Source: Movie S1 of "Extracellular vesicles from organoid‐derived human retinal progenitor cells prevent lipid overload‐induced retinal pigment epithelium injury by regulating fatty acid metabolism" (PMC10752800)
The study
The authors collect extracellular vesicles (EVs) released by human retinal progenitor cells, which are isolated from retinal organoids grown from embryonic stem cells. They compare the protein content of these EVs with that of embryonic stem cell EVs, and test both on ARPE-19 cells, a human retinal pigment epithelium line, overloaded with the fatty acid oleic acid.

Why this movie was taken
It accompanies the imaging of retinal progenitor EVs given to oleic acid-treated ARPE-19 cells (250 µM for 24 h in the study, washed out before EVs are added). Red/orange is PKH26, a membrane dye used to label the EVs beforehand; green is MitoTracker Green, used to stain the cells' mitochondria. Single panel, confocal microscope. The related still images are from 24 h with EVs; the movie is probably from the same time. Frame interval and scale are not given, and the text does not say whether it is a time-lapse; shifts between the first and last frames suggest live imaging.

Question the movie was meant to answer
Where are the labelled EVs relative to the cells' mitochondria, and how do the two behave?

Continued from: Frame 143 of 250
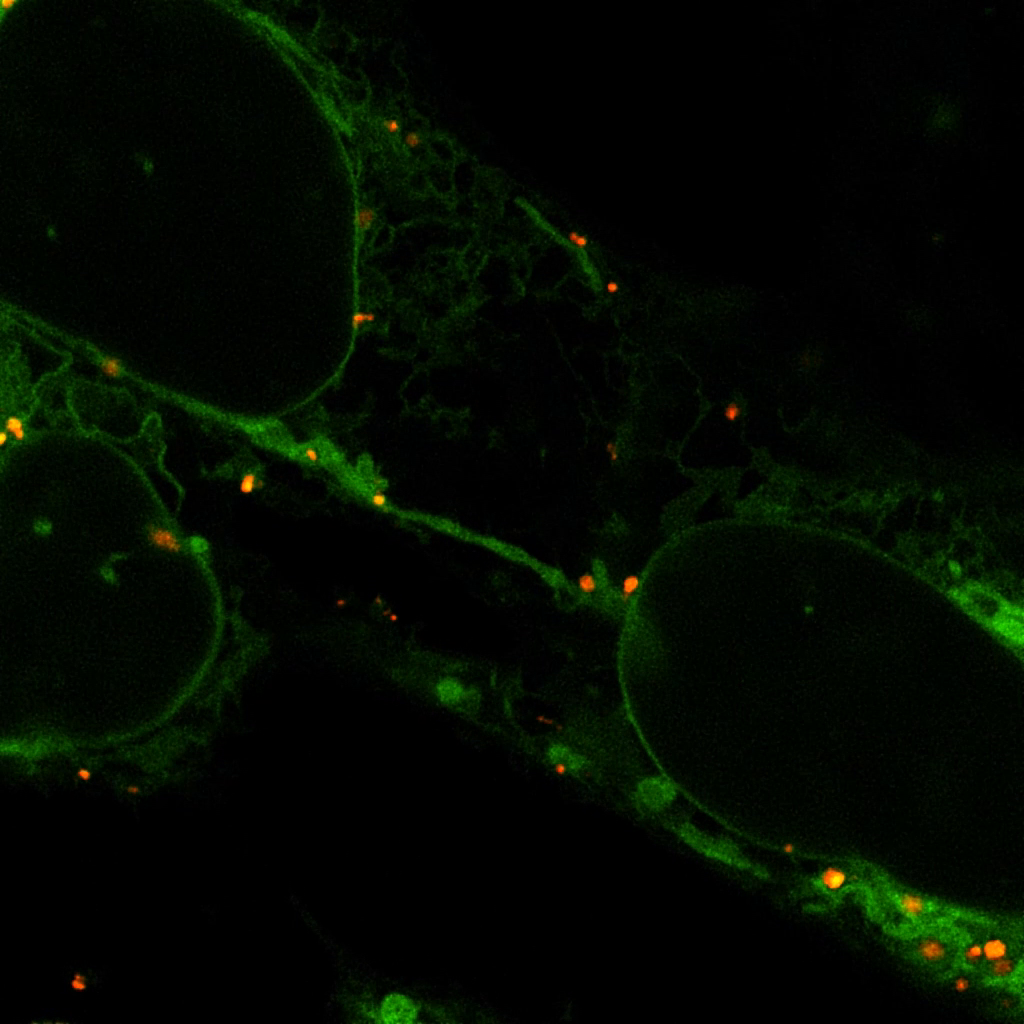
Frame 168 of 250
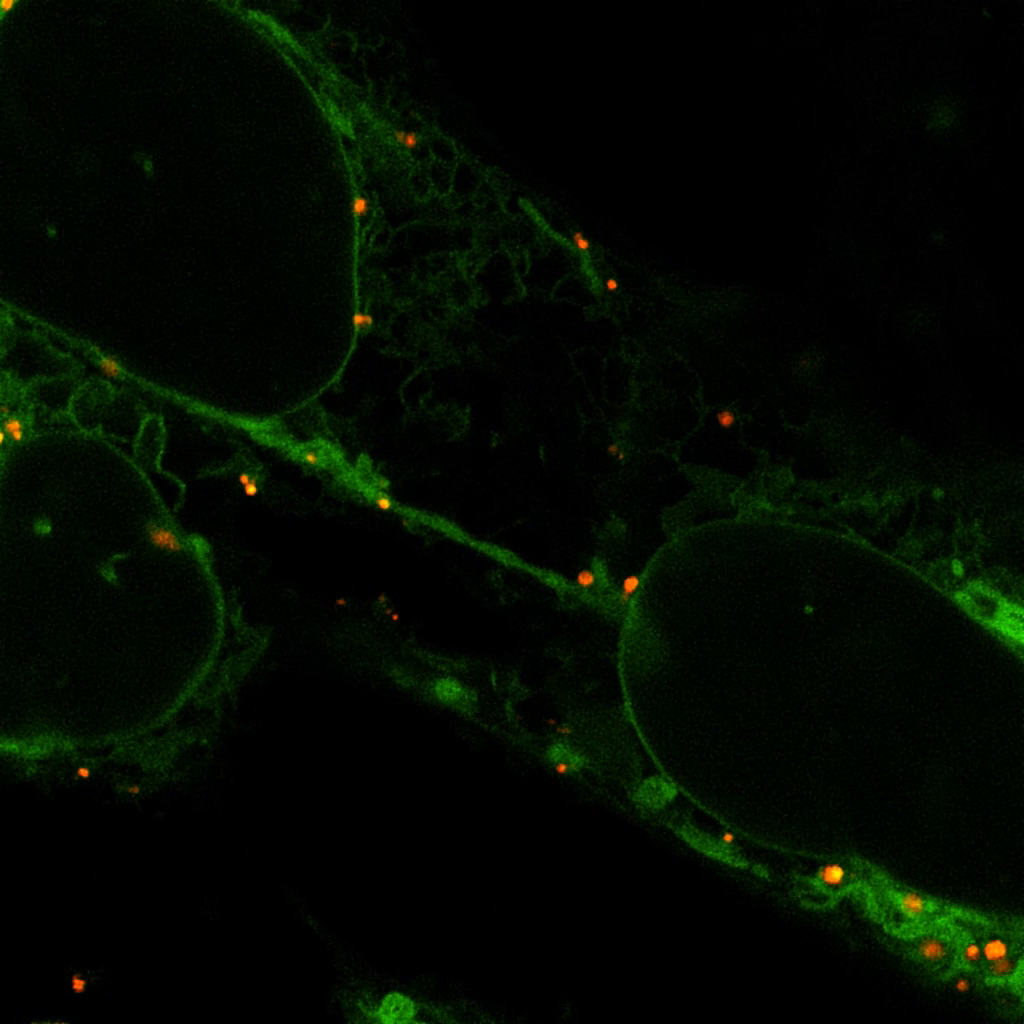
The cell makes one clear further transfer of PKH26 cargo while most carriers stay paused. The carrier that had run to the rim beneath the neighbouring nucleus waits there, for one scan lying just inside the nuclear outline, so it probably passes over or under the nucleus's edge. Mid-interval it jumps farther along, then settles beside an elongated, probably mitochondrial body. This continues its stop-and-go motor transport.

On the rod-shaped mitochondrion, the doubled carrier realigns along the rod's length without travelling far. Near the mitochondria-rich strand, two touching vesicles that had come to overlap as one elongated body swing open between scans, with the smaller now on the larger one's other side, so they adhere loosely or share a tether. The upper-edge pair fades, then reappears closer together; my separation reading was therefore too firm, if these are the same vesicles. The dim upper punctum of the first nuclear rim brightens late, by refocusing or arrival.

The large mesh punctum drifts partway back toward its nucleus, still joined to ER-like tubules that shorten with it. Small gaps in the ER-like sheet nearby fill in while the largest stays open, showing that its remodelling is partly reversible.

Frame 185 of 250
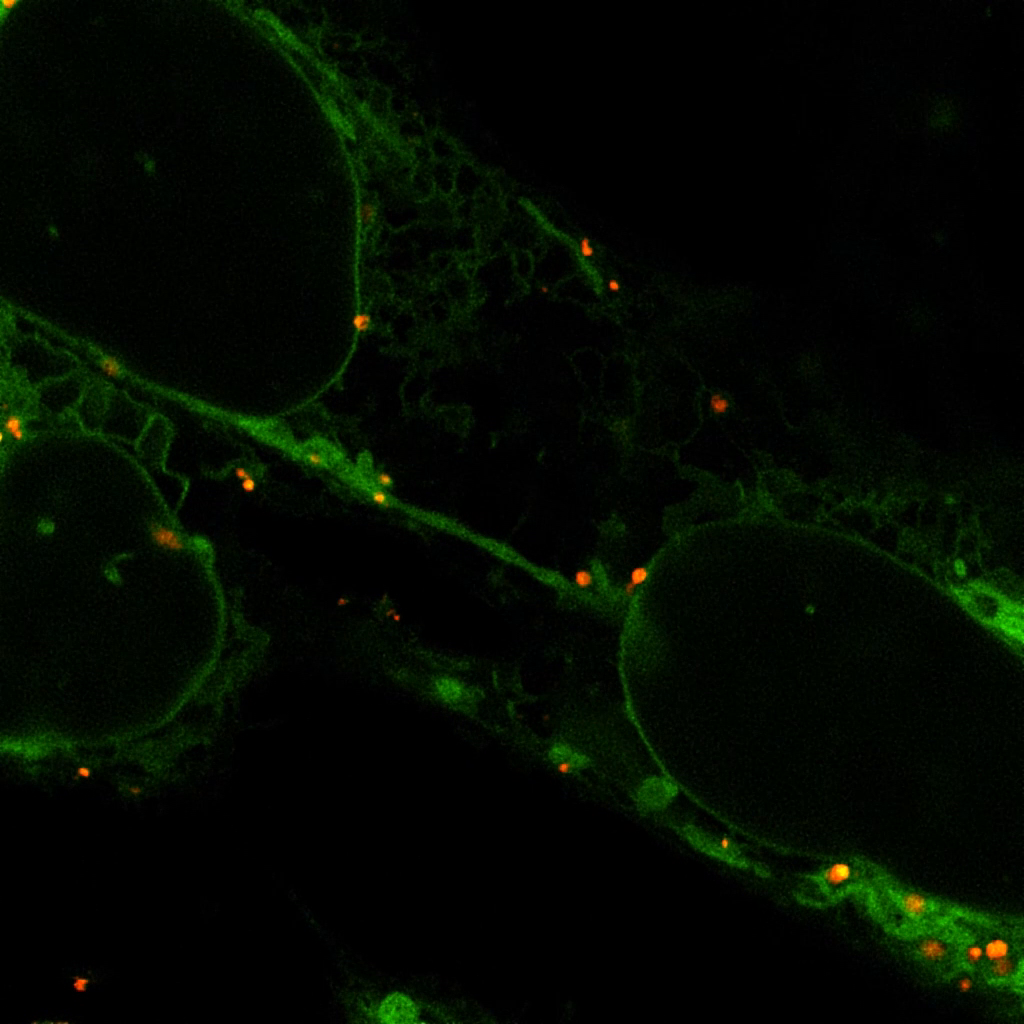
The cell keeps creeping PKH26 cargo along its organelles while the mitochondria hold position, so the two meet without moving as a unit. At the neighbouring nucleus, the rim carrier slides gradually along the envelope away from the strand, stretched with a faint tail, while the large punctum beside it stays put. This fits slow pulling by a motor, perhaps on a perinuclear microtubule. On the rod-shaped mitochondrion, the doubled carrier takes one short step early, then pauses again. Beneath the nucleus, the small punctum shifts onto the elongated, probably mitochondrial body; this is overlap, not proven contact.

On the strand, a second punctum reappears late beside the first, so my renewed fusion idea weakens again. The upper punctum on the first nuclear rim dims abruptly and the upper-edge pair fades, most simply by leaving focus. The large mesh punctum drifts steadily away from its nucleus again, keeping loose confinement plausible. No PKH26 visibly spreads into mitochondria.

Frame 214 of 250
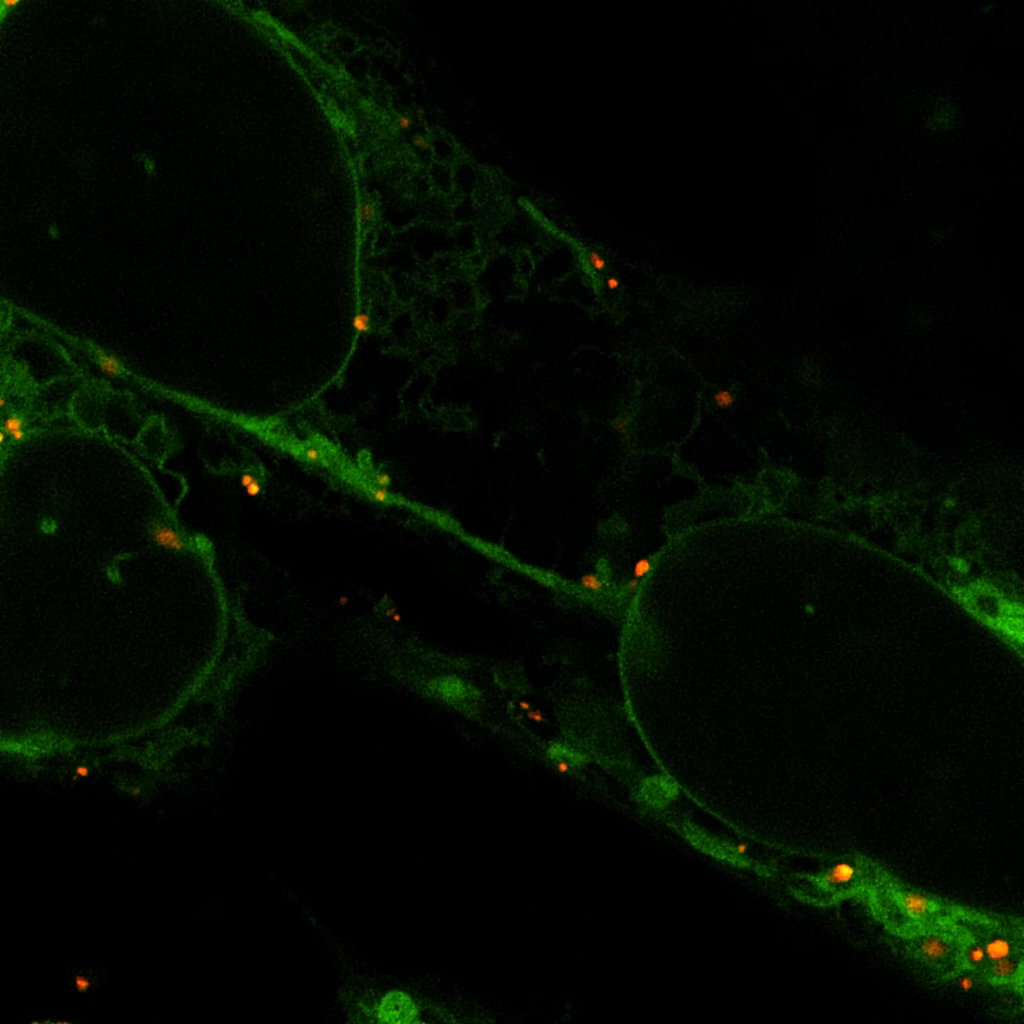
The cell moves the doubled PKH26 carrier farther along the rod-shaped mitochondrion, covering most of the distance early and then creeping toward the far tip. Its two parts stay together but now look more distinct, so they are probably two adjoining vesicles, or one two-lobed endosome. The tip punctum hardly moves and the rod holds its place, which again suggests a track alongside the rod, although repeated brief contacts remain possible.

Beneath the neighbouring nucleus, the small punctum fades, then reappears farther along toward the end of the elongated, probably mitochondrial body. If it is the same vesicle, its overlap there was passing. The rim carrier keeps sliding along the envelope, but what I called its tail now looks like a separate small body left behind.

On the strand, the pair stays resolved throughout, further weakening fusion. Late streaks beside a rounded body in the thin cytoplasm, and faint puncta at the upper edge, could be arrivals or refocusing. PKH26 still stays punctate.

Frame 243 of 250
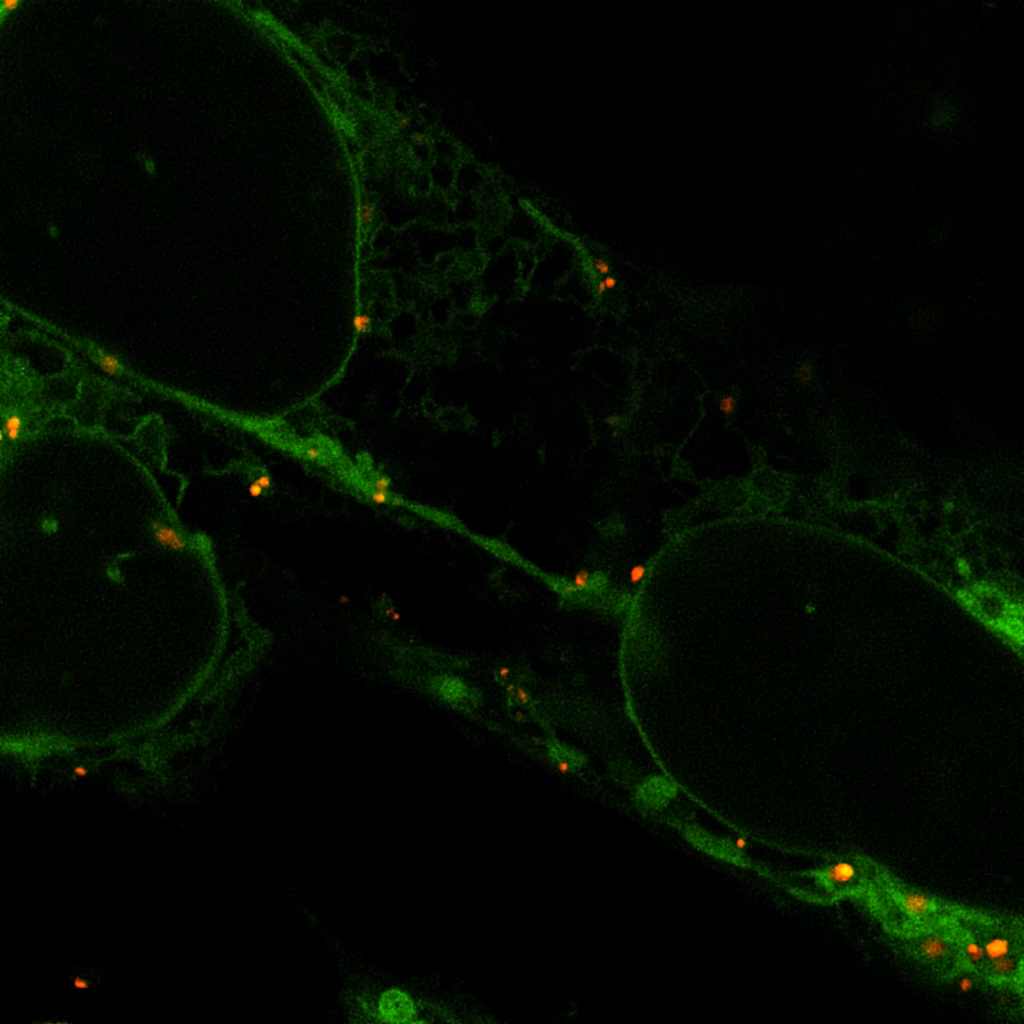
The cell rearranges PKH26 cargo at contact points while its mitochondria stay put. On the rod-shaped mitochondrion, the doubled carrier closes up a little more on the punctum at the far tip and stops just short of it. Late in the interval a third, small body comes up from beyond the tip over successive scans and settles against that punctum. The bodies stay distinct, so this shows a meeting, not fusion. The rod does not follow, which fits tracks that converge or end near its tip.

Beside the mitochondria-rich strand, the two touching vesicles pivot again without separating, the smaller swinging through roughly a right angle to the larger one's other side over several scans, as if they adhere or share a tether. The rim carrier at the neighbouring nucleus edges back toward the strand, a reversal of its slow slide.

In the thin process, the bodies that had lined up in the MitoTracker-free gap fade, then scattered puncta appear farther from the next rounded body, perhaps the same cluster dispersed. The first nuclear rim's upper punctum brightens and dims again, probably through focus. PKH26 remains punctate, without visible transfer to mitochondria.

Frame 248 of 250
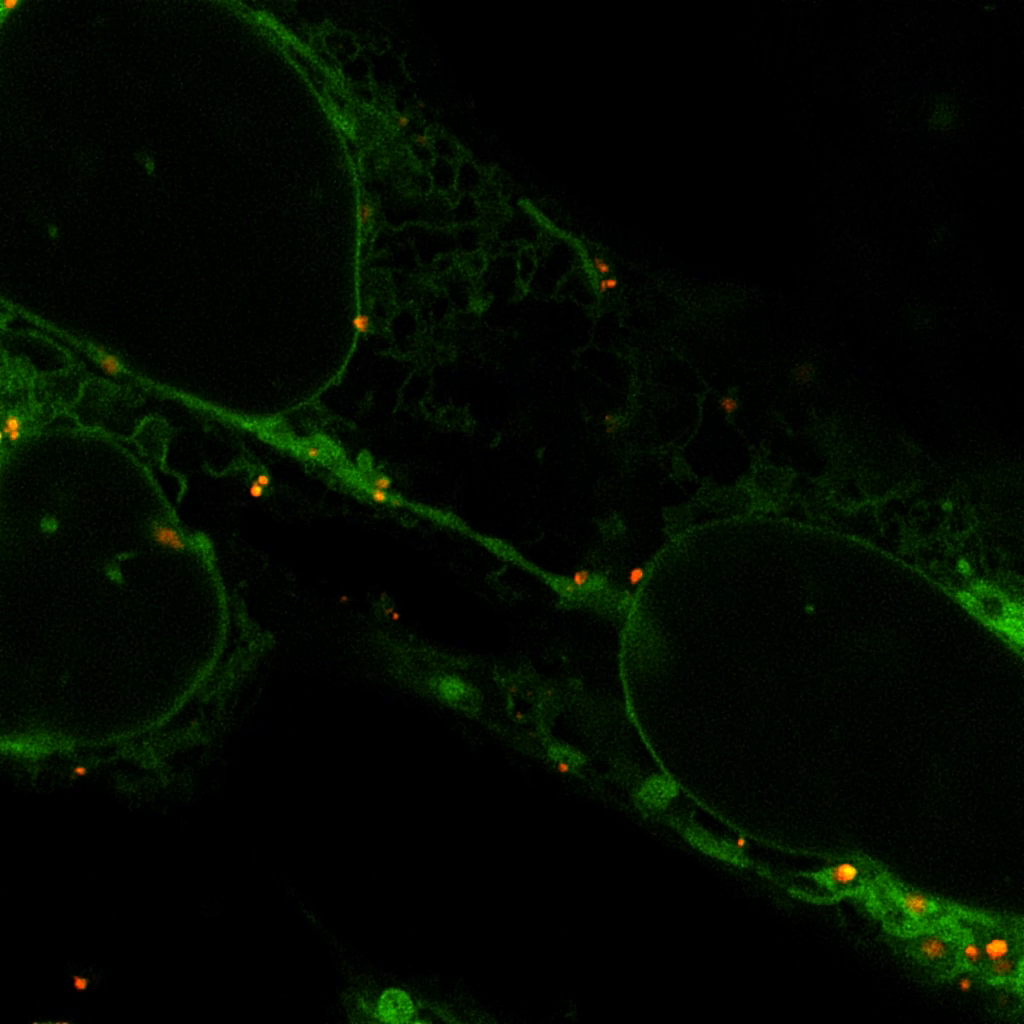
The cell keeps most PKH26 cargo parked against its organelles, and only a few vesicles rearrange locally. In the thin process, the scattered puncta fade almost completely together, while the punctum on the next rounded body stays bright. Loss from the focal plane is likelier than simultaneous breakdown or dye release, so I cannot say the cluster dispersed.

At the tip of the rod-shaped mitochondrion, the tip punctum and the small newcomer now look like one elongated, still lobed body. They may be pressing together or turning, and fusion is not shown. The rod does not respond. The two vesicles that pivoted beside the strand remain neighbours, hardly changed in spacing, so they are still held together. The ER-like mesh shifts again, and PKH26 stays punctate.

Only one new scan arrives in this interval, so these changes are a single step, and their speed and path cannot be read. Each scan is repeated over several frames, so only pauses that outlast several scans, such as the doubled carrier's long stop on the rod, are real pauses.

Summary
ARPE-19 cells hold PKH26-labelled cargo as discrete bodies among their organelles, probably EV-loaded endosomes or lysosomes, although dye aggregates are not excluded. Of 36 bodies that could be followed through at least a third of the movie, two thirds stayed within about one and a half of their own widths. Most of these lie beside nuclei, in the mitochondria-rich strand or in crowded perinuclear cytoplasm. A minority moves in short, sometimes reversing steps. This resembles the immobile perinuclear cloud and mobile periphery of endosomes in other cells (PMC4930482). No frame interval is given; the 250 frames hold 60 distinct scans, so times are frame numbers.

Three runs stand out. Between frames 23 and 39 one carrier reversed and ran along the cell edge. It moved onto a rod-shaped mitochondrion by 69, paused near its middle until about 119, and stopped just short of the far tip by 228, where a third small body arrived from beyond the tip at 236–244. Another left the strand's end and reached the neighbouring nuclear rim by 77. A third ran past a large stationary body to that nucleus's lower rim at 128–144, then on to an elongated, probably mitochondrial body by 161. Motors on microtubules would explain these runs, but neither is labelled. The ER-like mesh remodelled throughout, while the crowded mitochondria hardly changed. Several appearances, losses and apparent mergers probably reflect focus.

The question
The movie answers this partly. PKH26 cargo lies in mitochondria-rich cytoplasm, often touching or overlapping MitoTracker Green structures, but also on nuclear rims and in the mesh (frames 1, 60). The two mostly behave independently: a carrier travels along the rod while the rod keeps its place and its bend (69, 123, 185, 228). The punctum at the rod's tip drew away by 36 and returned by 86, so even that contact was not fixed. A punctum beside a rounded, probably mitochondrial body stays with it throughout, but neither moves enough to test tethering. PKH26 bodies away from any MitoTracker-stained structure also give signal in the MitoTracker channel, about as strongly as most others, so double signal does not show mitochondrial material in them. I saw no PKH26 spreading into mitochondria and no demonstrated fusion. A single optical plane cannot separate contact from overlap, PKH26 cannot show where EV proteins go, and without an untreated control the movie cannot show mitochondrial rescue.

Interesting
First, some cargo seems to move with the ER-like mesh rather than with mitochondria. One carrier stays at the tip of a faint thread as it drifts (3–40), and the large mesh punctum keeps its tubules as it slides along a gap (82–124) and as it steps away from the nucleus (140). ER tethers that restrain endolysosomes are known (PMC8316374), and some ER–late endosome contacts also involve mitochondria (PMC7371716), so EV cargo could meet mitochondria through the ER. I am moderately confident of the joint movement, but not of a molecular tether. A true ER marker with LAMP1 and RAB7, fast volumes, and loss of a tether such as SNX19 would test it.

Second, a PKH26 body sits just inside one nuclear outline beside a MitoTracker-bright body from frame 1 to 248, small MitoTracker structures lie within the nuclear outlines, and the running carrier briefly crosses one (149). Late endosomes carrying EV material associate with nuclear-envelope invaginations in other cells (PMC5362417), so this is possible here, but cytoplasm above or below the nucleus is equally plausible. Lamin staining with z-stacks or electron microscopy would decide.

Third, the unstained gaps are doubtful lipid droplets. The largest in the mesh turns from rounded to three-cornered as its tubules move (128–153), which suggests cytoplasm between tubules. In the thin process, a cluster repeatedly lines up along or across another changing gap (36–65, 140–157, 211–219), which could be a vacuole, a droplet or sparse cytoplasm. I have low confidence in any of these. A spectrally separate droplet dye and LAMP1, with and without oleic acid and EVs, would test it.

